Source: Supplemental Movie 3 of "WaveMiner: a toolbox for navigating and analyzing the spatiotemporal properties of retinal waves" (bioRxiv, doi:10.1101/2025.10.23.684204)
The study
The authors record spontaneous activity from isolated, flat-mounted neonatal mouse retinas on high-density microelectrode arrays and build software that filters out tonic firing, then groups active voxels connected in space and time into individual waves.

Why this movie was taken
To try the software under altered firing. The retina is from a P12 Vglut2-ires-cre::Gq-DREADD mouse, with an excitatory receptor in retinal ganglion cells. Left, baseline; right, after bath-applied 10 µM CNO, the receptor's agonist, meant to raise firing. Top: raw spiking data, displayed from blue to yellow (no colour key; presumably low to high). Middle: detected waves; each colour is one wave ID, black is no detected wave. Bottom: total spikes across the retina over time; the two y-axes differ. Electrodes are 87.5 µm apart. Recordings in this experiment lasted 10 min, with a 5 min wait after CNO; trace axes run 0-600, presumably seconds. No clock or scale bar; the real interval between movie frames is not stated.

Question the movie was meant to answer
How do the raw activity and the software's detected waves compare before and after CNO?

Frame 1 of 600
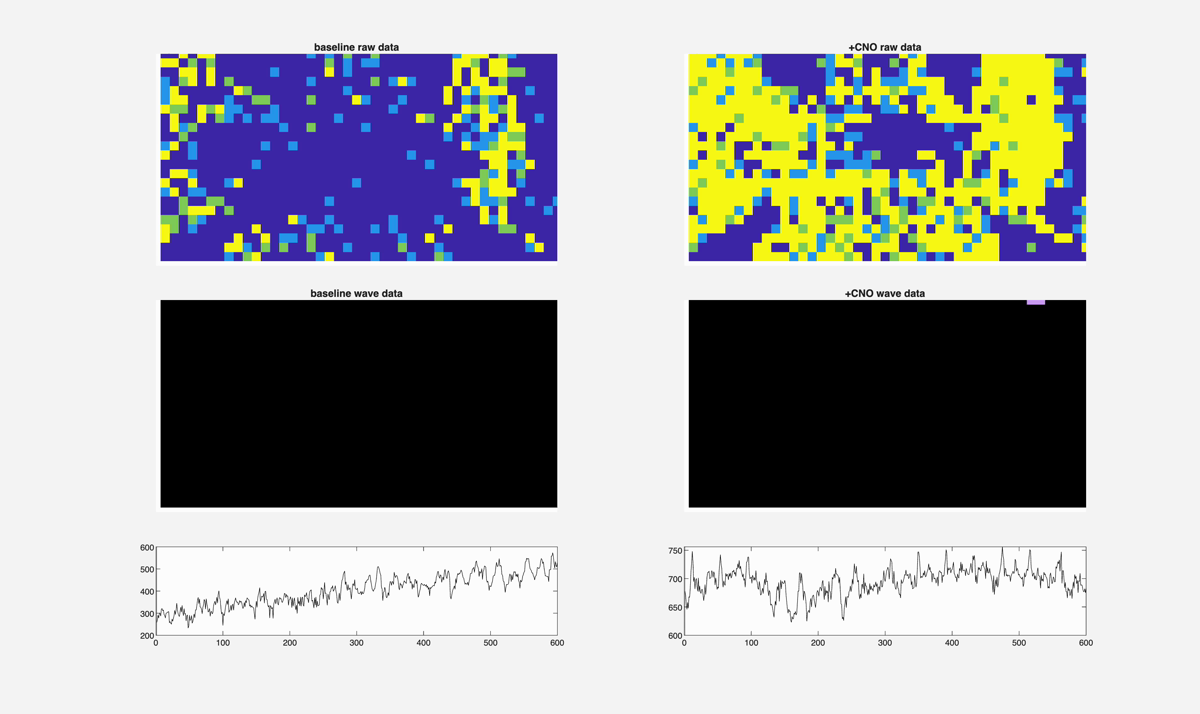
The tissue is a P12 mouse retina lying on an electrode grid that mainly picks up spikes from retinal ganglion cells, its output neurons. From other work, waves at this age spread through bipolar-cell glutamate and gap junctions, and fail without the bipolar cells' glutamate transporter (PMC4861735): neighbouring ganglion cells burst together and the burst spreads, probably helping to refine visual connections before eye opening. The Gq receptor sits mainly downstream of that generator, in the ganglion cells. CNO should depolarize them, so the test is whether extra excitability yields more waves or mostly sustained firing, which the software should filter out.

At baseline, ganglion cells fire mainly in two flanking territories, one reaching the array edge (the first flank) and one set in from it (the opposite flank), with sparse spiking between them and no detected wave. After CNO, strong firing covers most of the array, sparing a central patch and notches that narrow inward from the margins. The notches look like relieving cuts between petals of a flat-mounted retina, though no image confirms it. Only a sliver at one edge counts as a wave, consistent with mostly tonic drive.

The traces labelled total spikes nearly equal the number of electrodes firing at all: about 257 here at baseline and 678 with CNO. They report how widely ganglion cells are active and understate rises in rate per site. They span about 620–755 with CNO and 235–575 before, but the baseline climbs without drug, so CNO may not explain the whole difference.

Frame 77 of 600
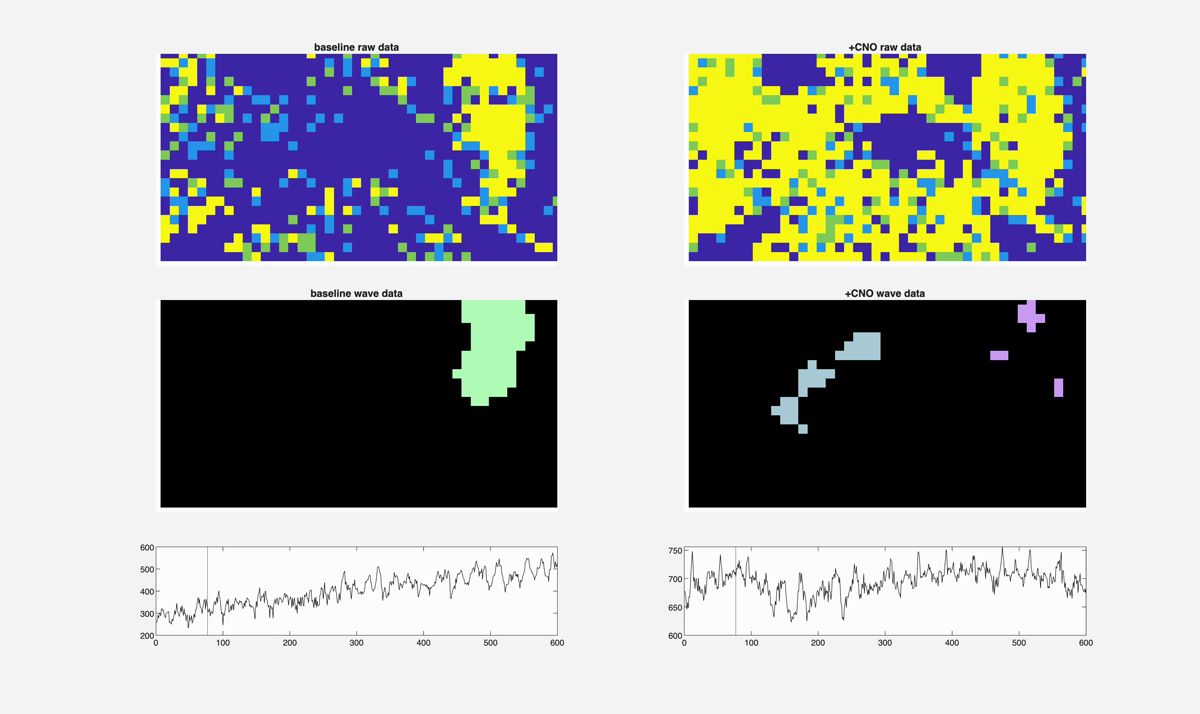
At baseline, ganglion cells fire in discrete episodes separated by quiet. Waves appeared in both flanks and along both margins, faded, recurred, vanished at frames 50–55 and then returned. Now the opposite flank is bursting together. A spot there and a separate upper-margin burst met through a thin strip at frame 63, and the flank has since filled into a block of 74 electrodes (about 0.6 mm²) under the same ID. In other retinas, pauses between such bursts reflect recovery of the circuit, probably including bipolar-cell glutamate release.

With CNO, about 700 electrodes are active, roughly twice baseline, and the same central patch stays quiet. Waves still occur, and an early one was large: a burst at the lower margin reached about 90 electrodes at frame 11 and moved inward, while a second spread from the upper margin and activity across the array rose to nearly 750 electrodes. A similar rise at frame 54 came with little detected wave. Most later waves are small fragments, such as the broken arc now present. This suggests the generator still works while tonic firing masks much of its output, although the display's apparent ceiling hides modulation. One ID lingers in the opposite flank almost throughout, probably successive bursts linked across gaps rather than one long wave.

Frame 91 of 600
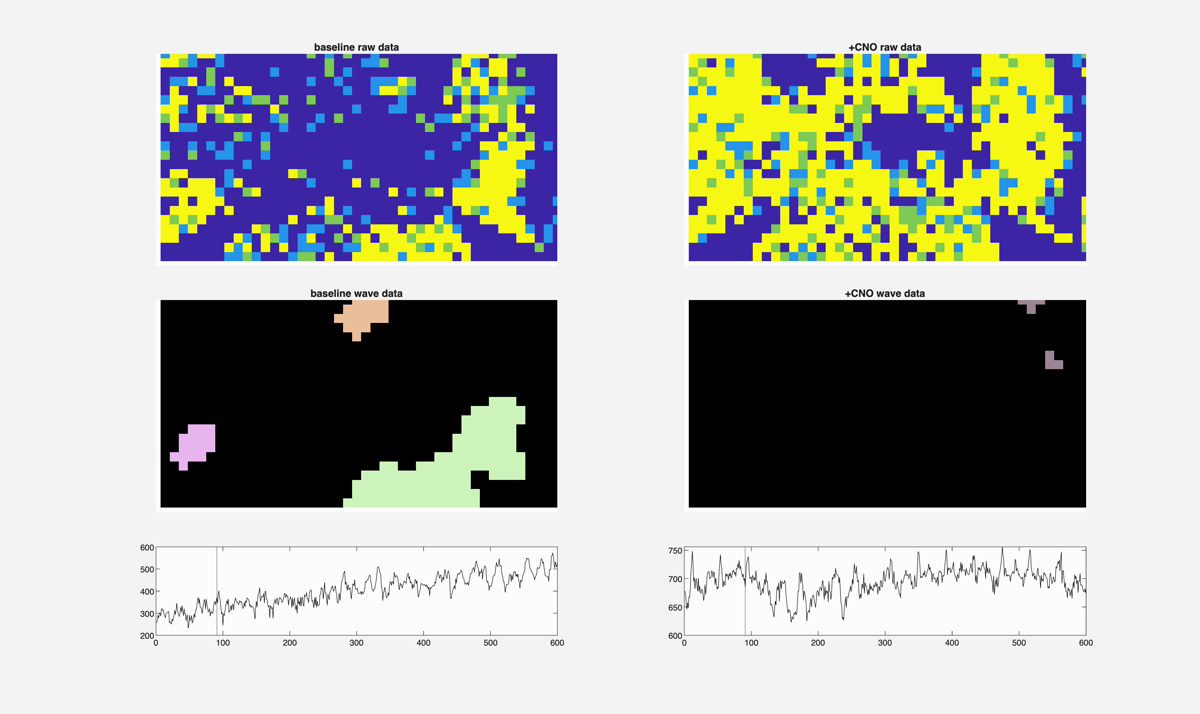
At baseline, ganglion cell bursting passes between territories. The upper part of the opposite flank broke into patches and fell quiet by about frame 83, and the next wave there filled the lower part instead. It began at two sites with one ID, which merged and now reach along the adjoining margin. Refractoriness left by the earlier burst probably favours this fresh tissue, although an independent start nearby could look the same. The first flank bursts from the array edge, stalls, then goes silent from the edge inward, while a third wave starts at the upper margin.

With CNO, the broken arc was more than a fragment: its active sites moved outward to the array edge over about seven frames, like a travelling front, so ganglion cells can still be recruited in sequence. A larger burst also spread at the upper margin near frame 82 and faded. Only two specks remain, and the lingering ID is not detected at this moment. Yet about 685 electrodes stay active, so widespread ganglion cell output is not accompanied by more detected waves now.

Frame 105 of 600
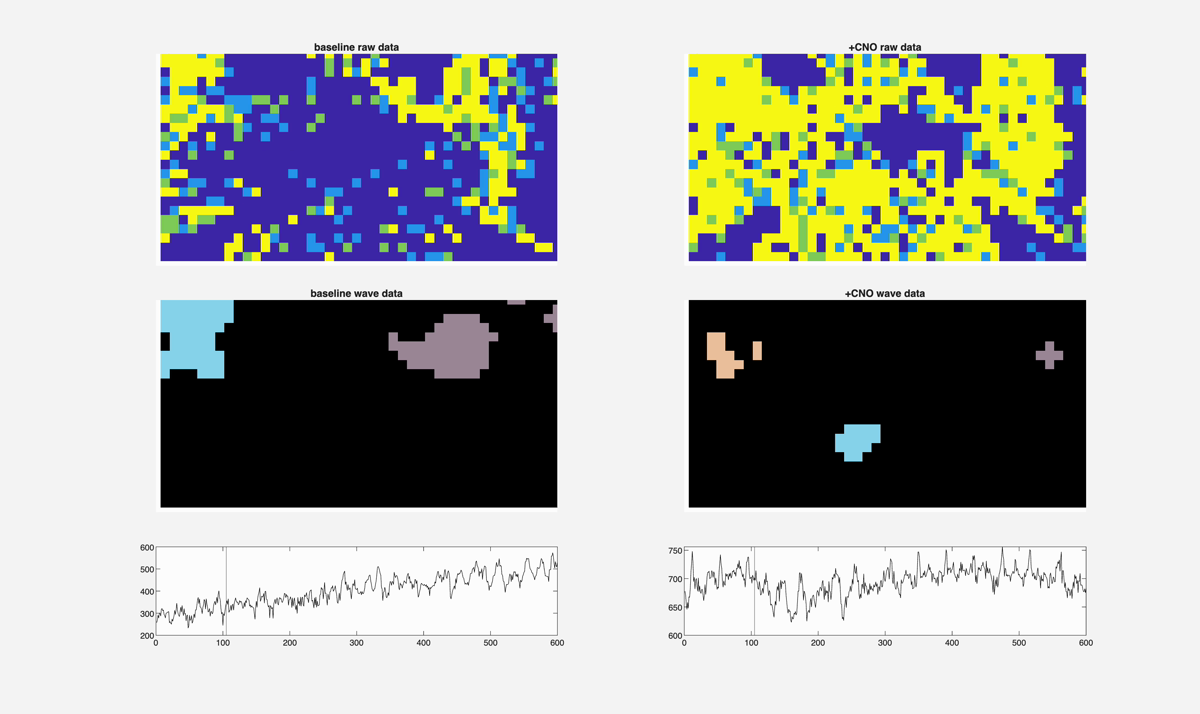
At baseline, ganglion cells finished one round of bursting, fell largely quiet and began another. The wave in the lower part of the opposite flank moved on along the adjoining margin, its trailing side shutting off first, and was gone by frame 100. New bursting then entered the first flank from the array edge and spread inward. Its starting site has already gone silent while cells around it still burst, as expected if an active front leaves refractory tissue behind, though one small gap is thin evidence. In the opposite flank, a small spot flickered for several frames before a larger burst, begun in the tissue between it and the upper margin, joined it under the same ID. That may be a smouldering start, or two events linked together.

With CNO, about 700 electrodes stay active, yet a wave below the silent central patch grew, shifted away from the array margin and shrank. It reached 50 electrodes at frame 101, close to the 54–59 of the baseline waves now under way, before falling to 15. Coordinated bursts can therefore still emerge from the tonic drive at nearly baseline size, if only for a few frames.

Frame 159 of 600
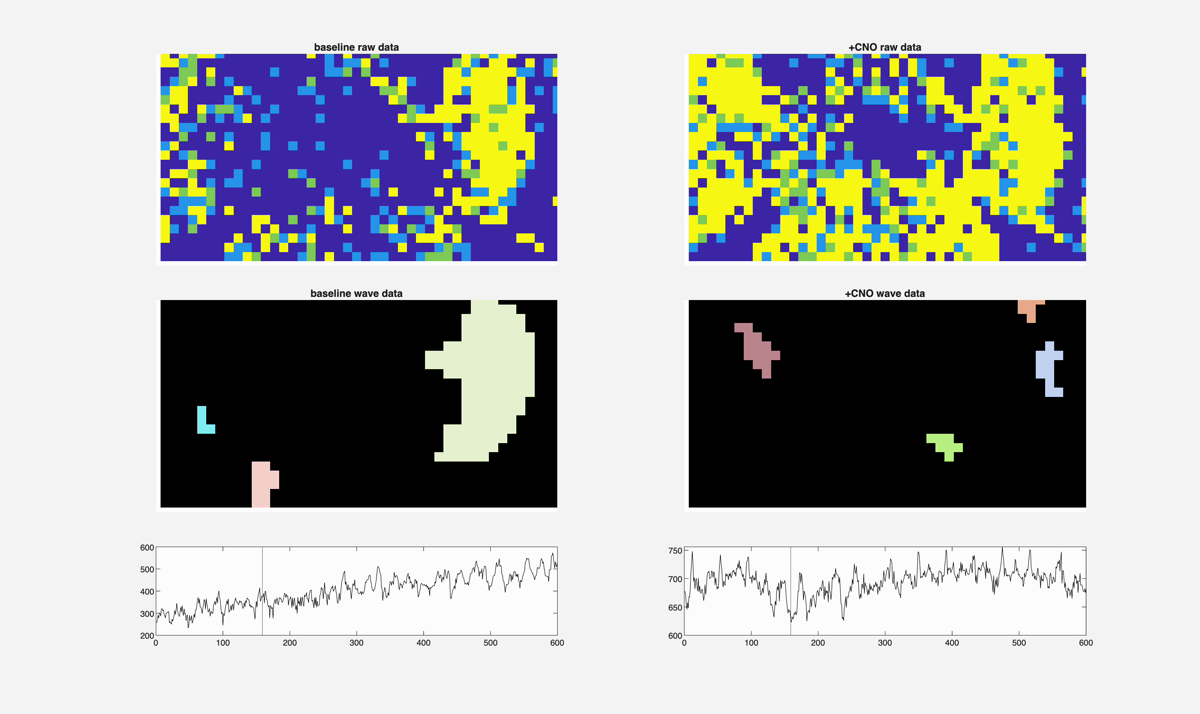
At baseline, ganglion cells have just been recruited into the largest wave at the moments examined so far, about 137 electrodes (1 mm²). After the earlier waves collapsed, one wave left the lower margin, arced through inner tissue by frame 117 and returned to the margin nearer the middle before dropping out of detection. An upper-margin burst then passed inward near frame 139 as a second ID appeared ahead of it and reached the first flank by 145, possibly one front split by the software. The opposite flank burst in its upper part near frame 127 and otherwise kept firing without being classed as a wave, apart from a flickering spot. A new wave began near that spot and filled the flank within about nine frames, with bursting also spreading into quieter neighbours. Rested bipolar-cell synapses probably allow such rapid recruitment.

With CNO, small waves came and went, with none near frame 132. A burst then moved from the upper margin to beside the silent centre at frames 145–151 and on toward the first flank, which now looks patchier. Active electrodes have dropped to about 625, so the drive is not a fixed ceiling. Post-burst depression may contribute. The waves detected at this trough are small, so masking by tonic firing may not fully explain their size.

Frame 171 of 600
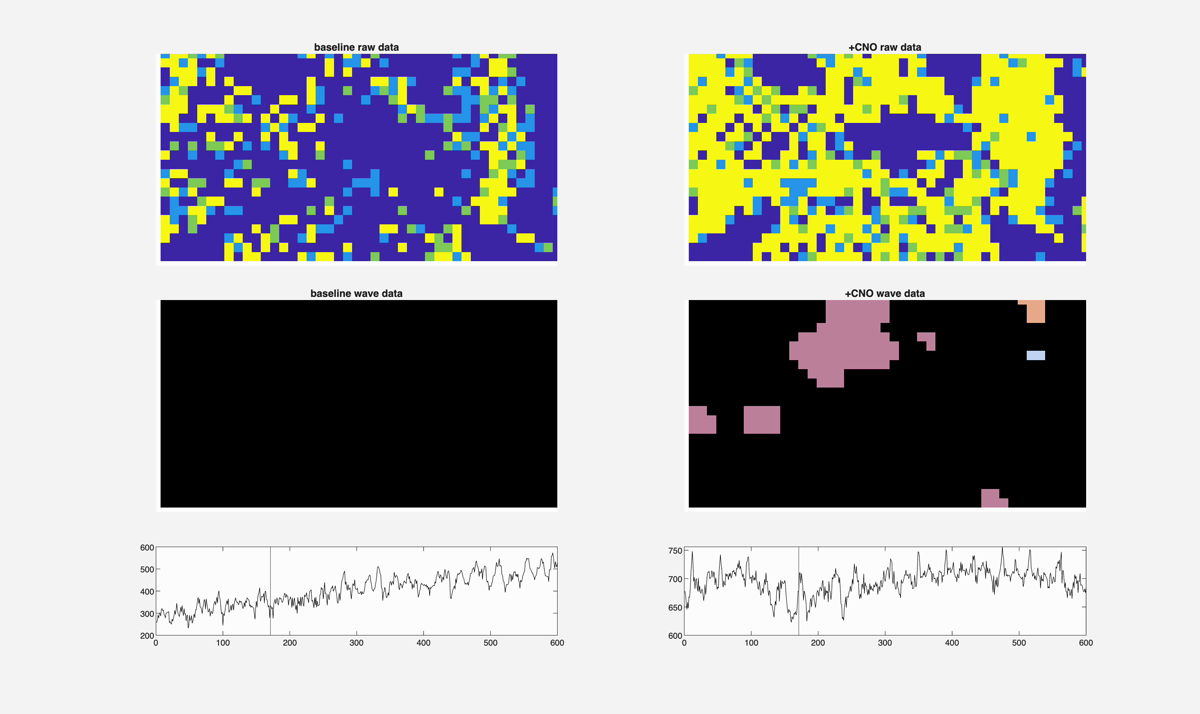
At baseline, ganglion cells shut down after the large wave, while bursting moves into neighbouring tissue. As the flank's lower part stopped, an arm advanced along the upper margin toward the middle, detached and died out; the flank's upper remnant lasted until about frame 169. Along the lower margin, one wave swelled and shrank as another ID appeared ahead of it, nearer the flank. This may be one relayed front split by the software. It faded near the recently active flank, consistent with refractoriness there. No wave is detected now, though a strip of that flank still fires.

With CNO, almost no waves were detected around frame 163. A burst then began at the upper margin and grew beside the silent centre over roughly four frames to about 80 electrodes, filling patchy tissue as the number of active electrodes began to recover. Ganglion cells that had quieted were probably available again. This larger wave weakens my earlier argument against masking: lower tonic firing may have helped reveal it. Its distant patches share an ID, but need not share an origin.

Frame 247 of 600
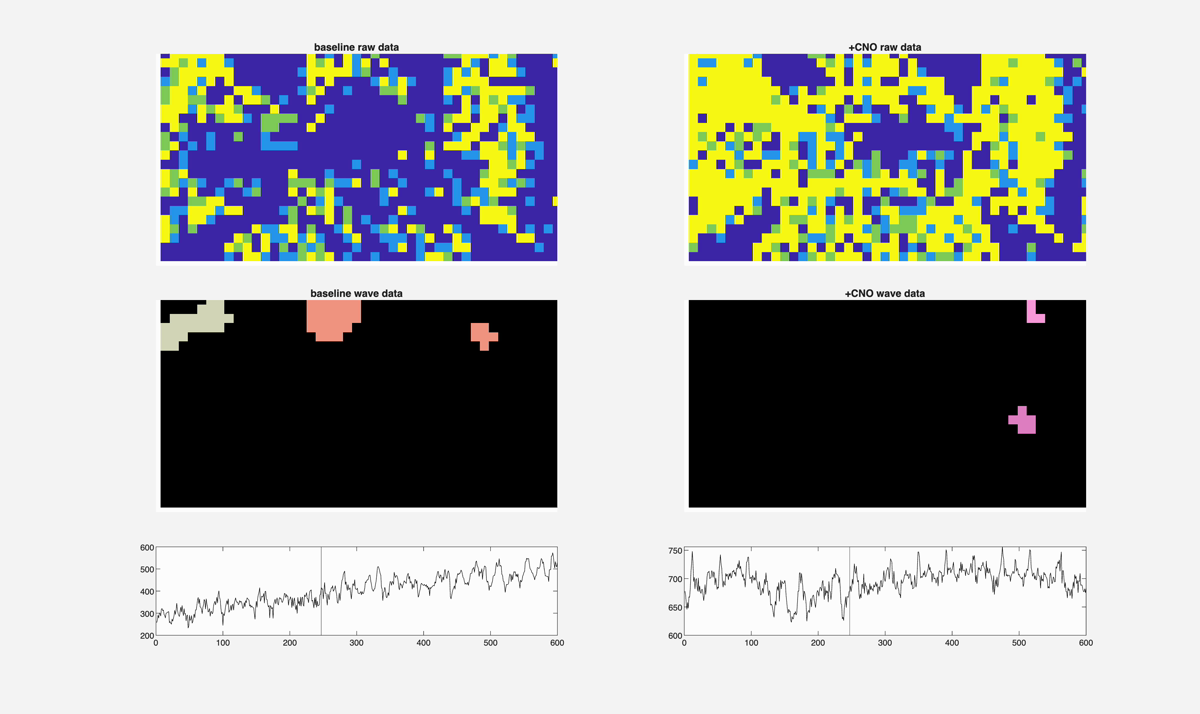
At baseline, ganglion cells keep passing bursts from one territory to another, and one wave shows its direction clearly. It occupied the upper end of the opposite flank at frame 222. By frame 234 the same ID had moved down to fill the middle and lower flank, leaving only a remnant at the upper margin. That fits recruitment ahead and refractoriness behind, probably through bipolar-cell glutamate. The first flank's upper corner, in a wave near frame 196, is in one again, so this tissue has recovered within about 50 frames. About 415 electrodes are active without drug, so the drift continues.

With CNO, the burst beside the silent centre grew into the largest drug wave so far, about 164 electrodes (1.3 mm²) at frame 174. It left the upper margin, swept past the centre and was in the first flank by 181, its centre moving roughly 1 mm in ten frames. Firing fell first at the upper margin, where it had started, and active electrodes dropped from about 710 to 625 by 183. Recruitment and shut-off behind a front therefore both survive the drug. Later waves stayed mostly small, and another trough near frame 237 revealed almost none, so low tonic firing alone does not unmask waves. The first flank has since refilled, with two small patches detected in the opposite one.

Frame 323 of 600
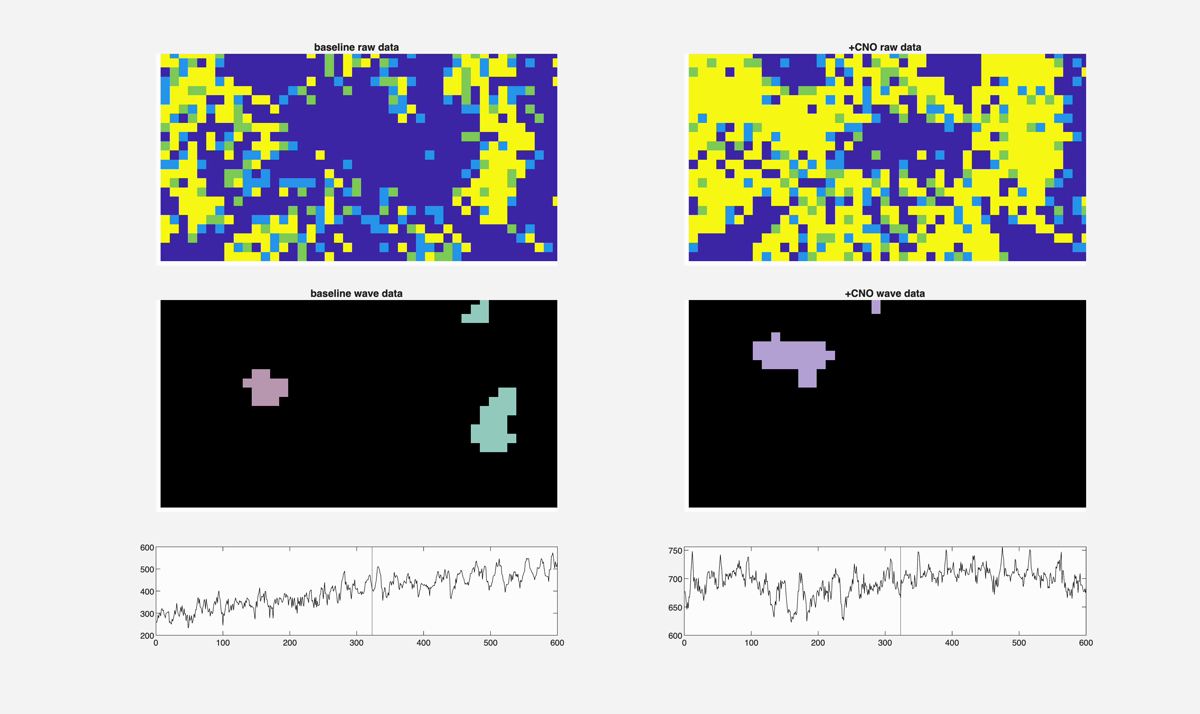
At baseline, ganglion cells alternate between near-silence and bursting, and the main burst was nearly array-wide. After the lull near frame 272, a wave in the opposite flank spread across to the upper margin, while the first flank's corner and then the lower margin ignited separately. All four territories were bursting by frame 281, with about 275 electrodes in waves. The first flank's corner had been in a wave until about frame 260 and was in this one by 277, so it can recover within about 15–20 frames. The opposite flank keeps firing through both lulls, near frames 272 and 310, with only a spot in its upper part detected. Each time, the same ID then covered a larger area. A repeatedly excitable initiation site could explain this, but so could local sustained firing that the software joins to separate bursts.

With CNO, roughly 665–735 electrodes stayed active, yet the refilled first flank produced waves around frames 258, 298 and now, the first reaching 87 electrodes and moving inward. My reading of that flank as simply sustained was too strong: the wave generator, probably bipolar-cell glutamate release, still recruits strongly driven ganglion cells. A brief rise in activity near frame 309 came with only small waves. The present patch, 29 electrodes, slightly exceeds the baseline ones, which are between peaks.

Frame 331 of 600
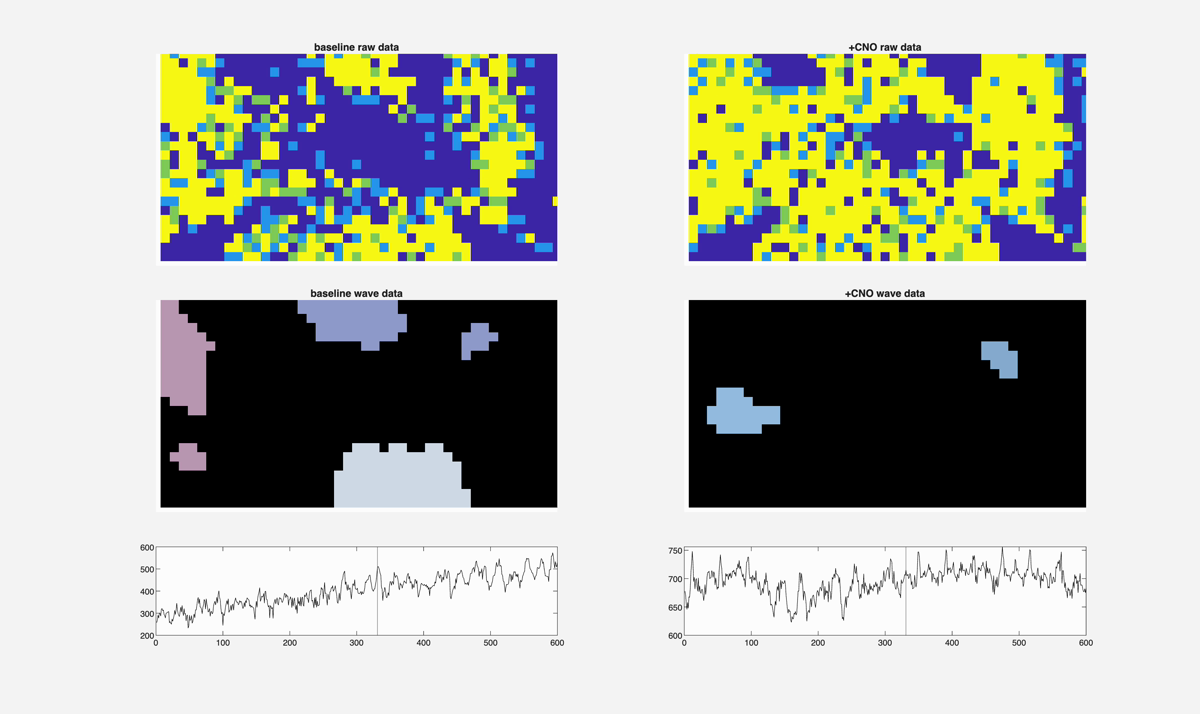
At baseline, ganglion cells leave a brief lull and burst in several territories almost together, lifting the number of active electrodes to a peak near 500. The opposite flank's wave vanished by frame 326, although many cells there kept firing. At frame 327 a speck ignited at the lower margin and spread within about four frames into a dome about 15 electrodes (1.3 mm) wide. A compact front widening from one point fits neighbour-to-neighbour recruitment, probably by bipolar-cell glutamate through rested tissue. The first flank's burst filled its upper corner, then ran down the edge. The upper margin ignited separately yet shares an ID with a spot in the opposite flank, which favours my earlier alternative that the software joins local firing to distant bursts.

With CNO, the wave in the upper first flank thinned into a diagonal strip and was gone by frame 327. Specks then grew within about three frames into a modest wave of 28 electrodes lower in that flank, so local recruitment persists. The lower middle also filled with firing, but no wave was detected there; sustained drive probably hides or replaces bursts.

